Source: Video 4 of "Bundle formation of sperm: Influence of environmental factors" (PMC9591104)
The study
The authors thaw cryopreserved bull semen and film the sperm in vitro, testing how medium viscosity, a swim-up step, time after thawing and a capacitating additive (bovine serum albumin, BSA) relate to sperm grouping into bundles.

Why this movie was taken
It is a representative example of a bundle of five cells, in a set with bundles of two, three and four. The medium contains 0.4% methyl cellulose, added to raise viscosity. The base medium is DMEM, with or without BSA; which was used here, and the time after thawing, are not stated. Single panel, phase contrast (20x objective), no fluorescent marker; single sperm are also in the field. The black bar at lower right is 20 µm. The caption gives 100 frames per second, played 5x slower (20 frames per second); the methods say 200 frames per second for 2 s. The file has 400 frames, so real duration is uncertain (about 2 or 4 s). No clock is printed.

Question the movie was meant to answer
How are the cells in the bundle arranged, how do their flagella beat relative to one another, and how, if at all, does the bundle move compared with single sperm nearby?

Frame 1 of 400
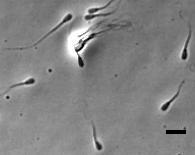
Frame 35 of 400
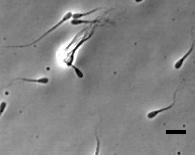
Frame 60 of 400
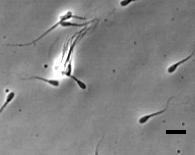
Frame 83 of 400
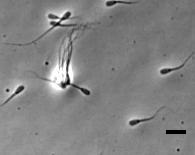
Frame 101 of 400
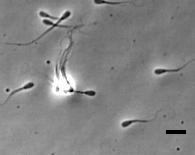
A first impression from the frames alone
The bundle and its former member turn counterclockwise while the trackable singles turn clockwise. Seen: the bundle turns through roughly 220° in one sense, and the released cell continues in that sense alone for about 200 frames. Singles followed long enough, including the newcomer, the cell that crosses the sheaf and the far-side single, turn the other way. Because the former member keeps this handedness alone, uneven thrust within the group is not needed to explain the sense of its curve. The released cell and the clockwise newcomer are both in focus when they overlap near frames 308-331, which weakens (but does not exclude, in a shallow chamber) the idea that they follow opposite walls. Established: bull sperm that do not roll in thick media can circle because the beat is asymmetric. Inference: members may share an upside-down roll orientation, so orientation could decide who stays together.

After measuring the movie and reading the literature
Sperm bundle circles against its neighbours in one movie
In one movie a clump of bull sperm, and one cell that breaks free of it, circle counterclockwise while all six separate sperm that could be scored circle clockwise, but in the paper's four movies clumps turn either way (three of six each way), so the contrast probably only reflects which way up, or on which surface, non-rolling sperm swim.

What cannot be tested comes first: head face, swimming depth and the senses of the cells that remain in the bundle are not visible here, so the cause of the turning is inferred.

What is seen is firm for this movie. The bundle turned about 230° counterclockwise by two trackers. One cell, its tail held at the bundle front until about frame 160, turned the same way and then another 201° alone. Six of six scorable singles turned clockwise, one through 274°; some of the others were followed only briefly and had blocks of the opposite sign. The released cell crossed a clockwise cell near frames 302-342 and both kept their curves.

The contrast is not general. Over four movies, three of six bundles turn each way. The bundles in Videos 2 and 3 turn clockwise through 246° and 346°, in Video 2 along with most singles. Two pairs in Video 1 turn counterclockwise, but that movie has no reliable single for comparison. Two singles not seen in any bundle, one each in Videos 2 and 3, turn counterclockwise.

The plainest explanation is ordinary non-rolling sperm with one face or the other toward the observer, or following one wall or the other. In bull sperm a rare roll reverses circling without significantly changing curvature, and viscosity suppresses rolling; in mouse sperm the face toward the surface fixes the sense. Bull sperm in viscoelastic fluid turn both ways. Consistent with this, the released cell and one single trace circles of similar size and opposite sign; the other singles' circles are wider.

Flipped roll and opposite wall cannot be separated. The released cell is as sharp as its neighbours, but that measure was not calibrated, and heads pass over each other undeflected.

The reader's inference that uneven thrust is not needed for the sense of the bundle's curve is reasonable but rests on one misaligned cell. The idea that orientation decides who stays together is untested: the one cell that agrees is the one that left. A second cell, hidden at the bundle for about 100 frames, came out turning clockwise; its displacement and turning rate fit a cell swimming beneath the bundle rather than a member.

The source paper says only that this bundle's poorly aligned heads hurt forward motion; none of its five figures shows turning. What is left as new is one bundle and one released cell sharing a sense, a single example of a known behaviour.

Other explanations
1. Opposite wall (about 30%). For: heads cross fully without deflection; the crosser passes the bundle without obvious deflection; a far-wall cell would appear to circle in reverse. Against: released cell is as sharp as CW cells, an uncalibrated test. Chamber depth for these films is not stated.
2. Uneven thrust or drag in the bundle as the sole cause of its curve (about 10%). For: the paper says this bundle's heads are poorly aligned. Against: the former member curves the same way alone, but it is one cell, tilted about 50-95° to the bundle axis while attached (eye estimate), so a poor proxy for the rest.
3. Orientation decides who stays together (under 5%). For: bundle and its 1 released cell agree. Against: the cell that agrees is the one that left; a second cell that spent about 100 frames hidden at the bundle came out turning CW (probably only passing beneath it); minority-sense singles occur outside bundles.
4. Identity swap, drift or repeated frames (under 3%). Against: curves continue smoothly through the crossing; stationary spot and stuck cell stay nearly in place in the sheets.

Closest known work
Nearest: PMC8387022 (passages opened), bull sperm; non-rolling cells circle with an asymmetric beat, viscosity suppresses rolling, rare rolls switch CW/CCW without significantly changing curvature. Same: species, circling, both senses at equal curvature. Differs: single cells; no bundles in the passages read.
PMC4354980 (passages opened): mouse; cheek orientation fixes CW or CCW; attached duos and trios described. Differs: species; group sense not compared with ex-members in the passages read.
PMC9535079 (passages opened): bull sperm in viscoelastic fluid turn both ways, clusters curve less, cells leave freely. Differs: cells not attached; cluster and leaver not compared in the passages read.
PMC5466690 (searched for turning terms, no match): bull sperm clusters. PMC13031697 (one passage): bundle motion modes. PMC4667638 (abstract only): planar slither swimming.
Left as new: one bundle and one cell it released sharing a circling sense, a single example.

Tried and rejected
Seeded head tracking in Video 2 jumped onto stuck cells; those values were discarded and the CCW single was read from sheets and clean segments (+90° and +89° halo segments). In Video 1 the second tracker followed the same lower pair from both seeds, so the upper pair rests on a check and the sheet. Heading-aligned head images looked mirrored between the released cell and some CW cells, but path curvature contributes and one CW cell showed the opposite tail offset, so this was not used. Head sharpness as a depth test: no difference, no calibrated control. The attached-phase circle fit (R 16 px) was unreliable. Counting sheaf flagella, to tell whether the released cell is one of the authors' five, was not reliable at this pixel size. Tests that cannot be run here: head face, depth, senses of remaining members, joining events. Searches on bundle curvature and ex-member handedness found nothing on point.

